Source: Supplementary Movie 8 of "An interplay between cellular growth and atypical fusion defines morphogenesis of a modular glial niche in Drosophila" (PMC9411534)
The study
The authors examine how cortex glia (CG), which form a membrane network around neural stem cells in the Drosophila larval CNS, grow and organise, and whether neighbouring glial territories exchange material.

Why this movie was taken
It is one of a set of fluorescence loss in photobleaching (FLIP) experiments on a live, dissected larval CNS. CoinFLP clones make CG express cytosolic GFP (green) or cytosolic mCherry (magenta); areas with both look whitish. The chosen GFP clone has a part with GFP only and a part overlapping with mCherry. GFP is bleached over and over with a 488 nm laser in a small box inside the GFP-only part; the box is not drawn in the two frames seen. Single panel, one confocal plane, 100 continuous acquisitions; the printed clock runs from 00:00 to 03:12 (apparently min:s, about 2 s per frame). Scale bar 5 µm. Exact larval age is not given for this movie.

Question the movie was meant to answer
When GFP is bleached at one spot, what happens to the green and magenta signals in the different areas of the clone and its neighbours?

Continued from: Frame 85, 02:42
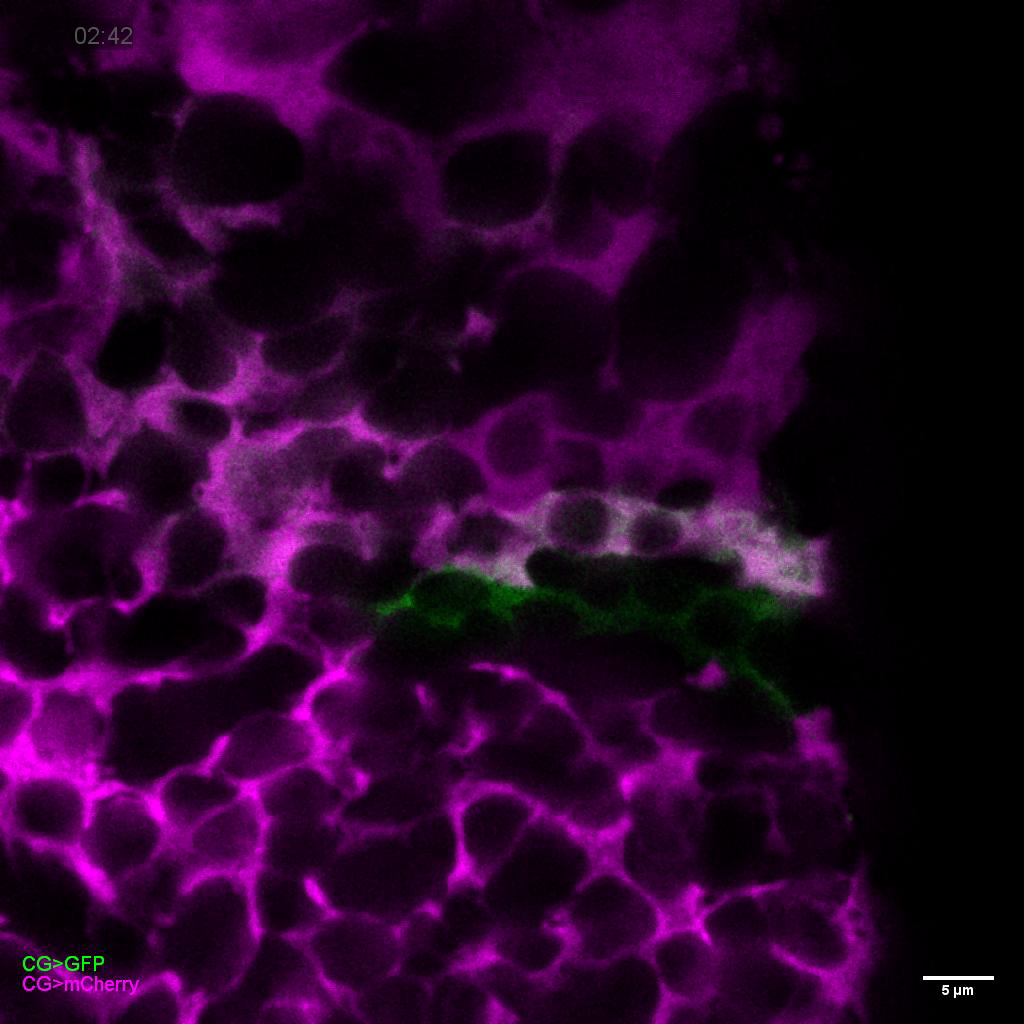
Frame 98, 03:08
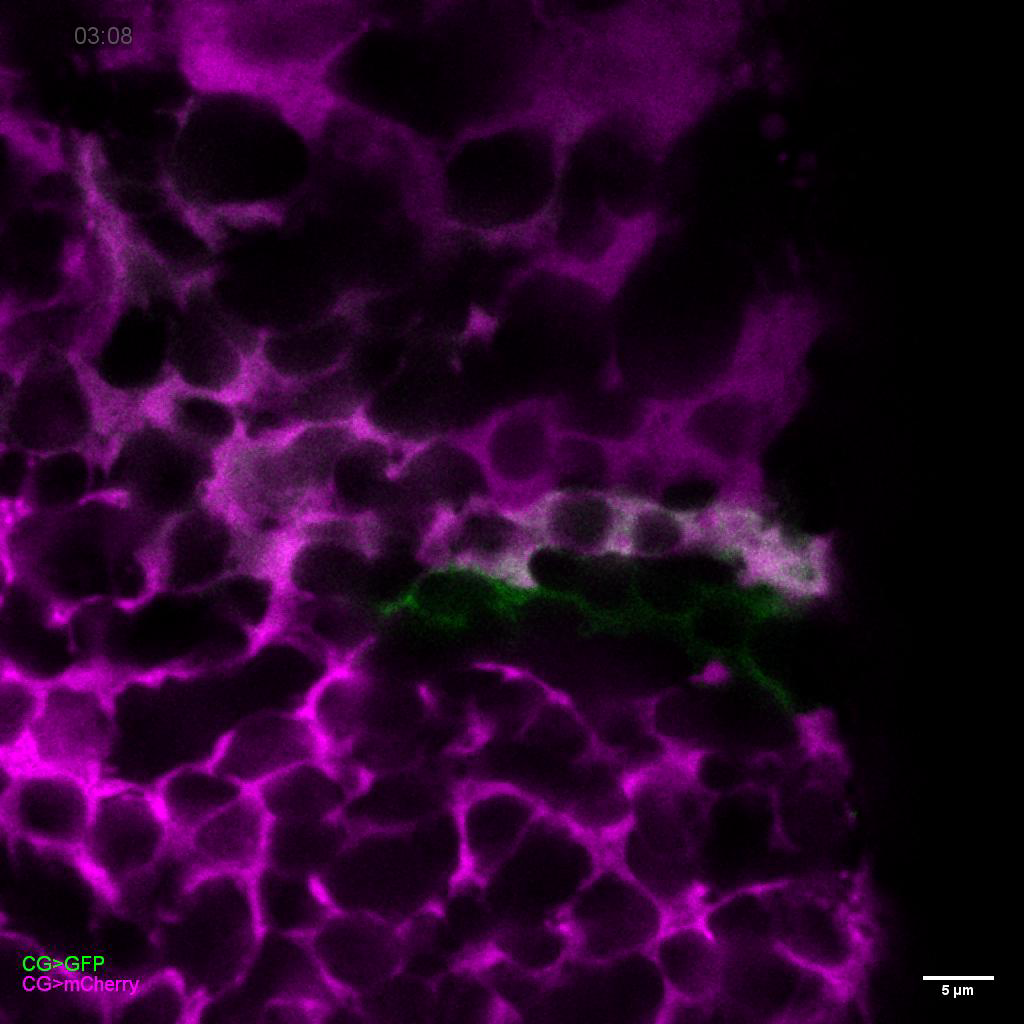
The GFP-only glia are nearly drained in most places but not all: the middle is down to about 7 percent of its starting GFP, the surface end and the lower process to about 10 percent, and the inner end to about 20 percent. Over these 26 s all four still fall by 15 to 20 percent. What remains probably reflects slow supply through thin passages and from glial sheets just out of plane. The adjoining double-labelled glia keep their pale mix of GFP and mCherry, and the mCherry glia on the other flank are unchanged apart from slight drift.

mCherry gives a second argument for a barrier. It is about the same size as GFP, yet the depleting strip shows no mCherry above a few percent of its neighbours, although mCherry-rich cytoplasm lies against it; likewise the mCherry-only flank shows no GFP. Even a slow opening lasting hours should have let some across, so this weakens the case for a persistent slow leak. A recent or brief connection that has since closed remains possible. The movie thus shows GFP exchanging within one glial territory, with no clear exchange with its neighbours over about three minutes.

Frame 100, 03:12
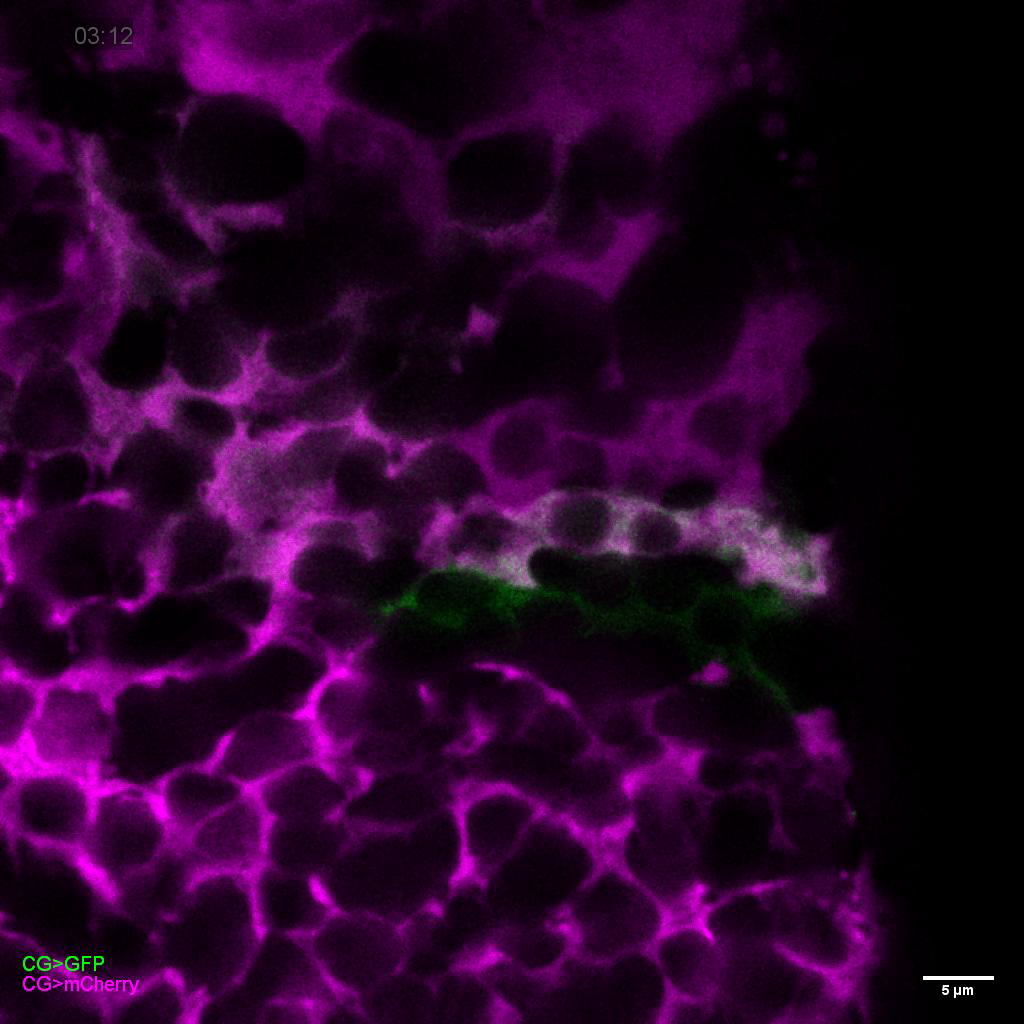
The glial territories did not visibly change over these last 4 s: small differences in the strip and the deeper meshwork are no larger than frame-to-frame noise or drift. The GFP-only glia keep a faint residue, strongest around the cell body at the inner end, where about a fifth of the starting GFP is left. Its persistence suggests that supply to the bleaching site is slow, not that the arm is sealed off, because it has dimmed throughout.

The double-labelled glia still hold GFP and mCherry right against the depleted strip, and the mCherry glia on the other flank are steady. The movie therefore ends with GFP lost throughout one glial territory and retained by its neighbours, which fits a membrane border closed to GFP-sized proteins. Whether the double-labelled glia share one cytoplasm is not tested by this bleach. Companion recordings of what appears to be the same clone (Supplementary Movies 9 to 11) do test it: bleaching in the GFP-rich band empties that band of mCherry, bleaching in the deeper meshwork empties that meshwork, and neither empties the other.

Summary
Cortex glia spread thin cytoplasmic processes around neural stem cells and neurons. Freely diffusing GFP tests which processes share cytoplasm, because repeated bleaching at one spot drains every compartment open to it. At 00:00 the GFP-only strip was strongly fluorescent along its length. Its middle, the probable bleaching site, lost more than a third of its GFP within about 2 s and then faded more slowly. The surface end and the lower process fell to half by about 00:30, the inner end only by about 01:20, although it was draining from the early frames. From about 01:00 every part lost roughly 15 to 20 percent of its remaining GFP per 25 s (the surface end somewhat more at first), and the inner end kept nearly three times the GFP of the middle. By 03:12 about 7 percent was left in the middle, 10 percent in the surface end and lower process, and 20 percent in the inner end. This sequence fits one continuous glial cytoplasm, with flow probably limited by a narrow passage or a large pool in the inner arm. The touching double-labelled glia kept most of their GFP, and mCherry persisted on both flanks. Intact membranes probably separate these territories, at least for proteins the size of GFP and over about three minutes.

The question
GFP is lost throughout the GFP-only glia, including processes far from the probable bleaching site, while the double-labelled glia beside them keep most of theirs. The deeper double-labelled meshwork loses only a few percent; the band against the strip loses about a fifth to two fifths, most where it touches the strip and mainly in the first minute, which fits overlapping strip processes within the optical section. In companion Movies 10 and 11 the band also fades by about a fifth when bleaching is elsewhere, so this decline is not good evidence for a leak. mCherry stays largely stable in both double-labelled and mCherry-only glia. The frames at 00:00, 00:36, 01:52 and 03:12 show this best. The movie clearly answers what happens to the two signals, and supports free GFP movement within one territory without clear exchange across its border. It answers only partly why: the box is not drawn, very slow or past exchange is not excluded, and the movie cannot show how double labelling arose.

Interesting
1. The double-labelled glia contain two regions with different GFP to mCherry ratios, a GFP-rich band beside the strip and a deeper meshwork with about a third to a half as much GFP per mCherry, meeting within about 3 µm. Well-mixed cytoplasm should even this out, so they are probably separate compartments. Companion Movies 9 to 11, apparently of the same clone, support this: bleaching one region drains it and spares the other. I am confident of the separation; how each region came to hold both proteins is uncertain. Following the two regions from the time of clone induction would show whether each arose by its own fusion.

2. Small mixed patches at the strip's lower process shift to mCherry alone as GFP drains: at its tip GFP falls by more than 90 percent in step with the process, while mCherry does not fall. At the start, GFP outlines these mCherry processes, so GFP-only glia probably wrap or overlie neighbouring glia there without sharing cytoplasm. I am fairly confident. Super-resolution or electron microscopy with membrane markers would show whether separate membranes lie between them.

3. The inner end drains more than twice as slowly as the lower process, even where it lies no farther from the bleaching site, perhaps through a narrow neck or because out-of-plane cytoplasm feeds it. The delay is clear, its cause uncertain. A volume stack with a diffusion model, or moving the bleaching box to that end, would separate these explanations.

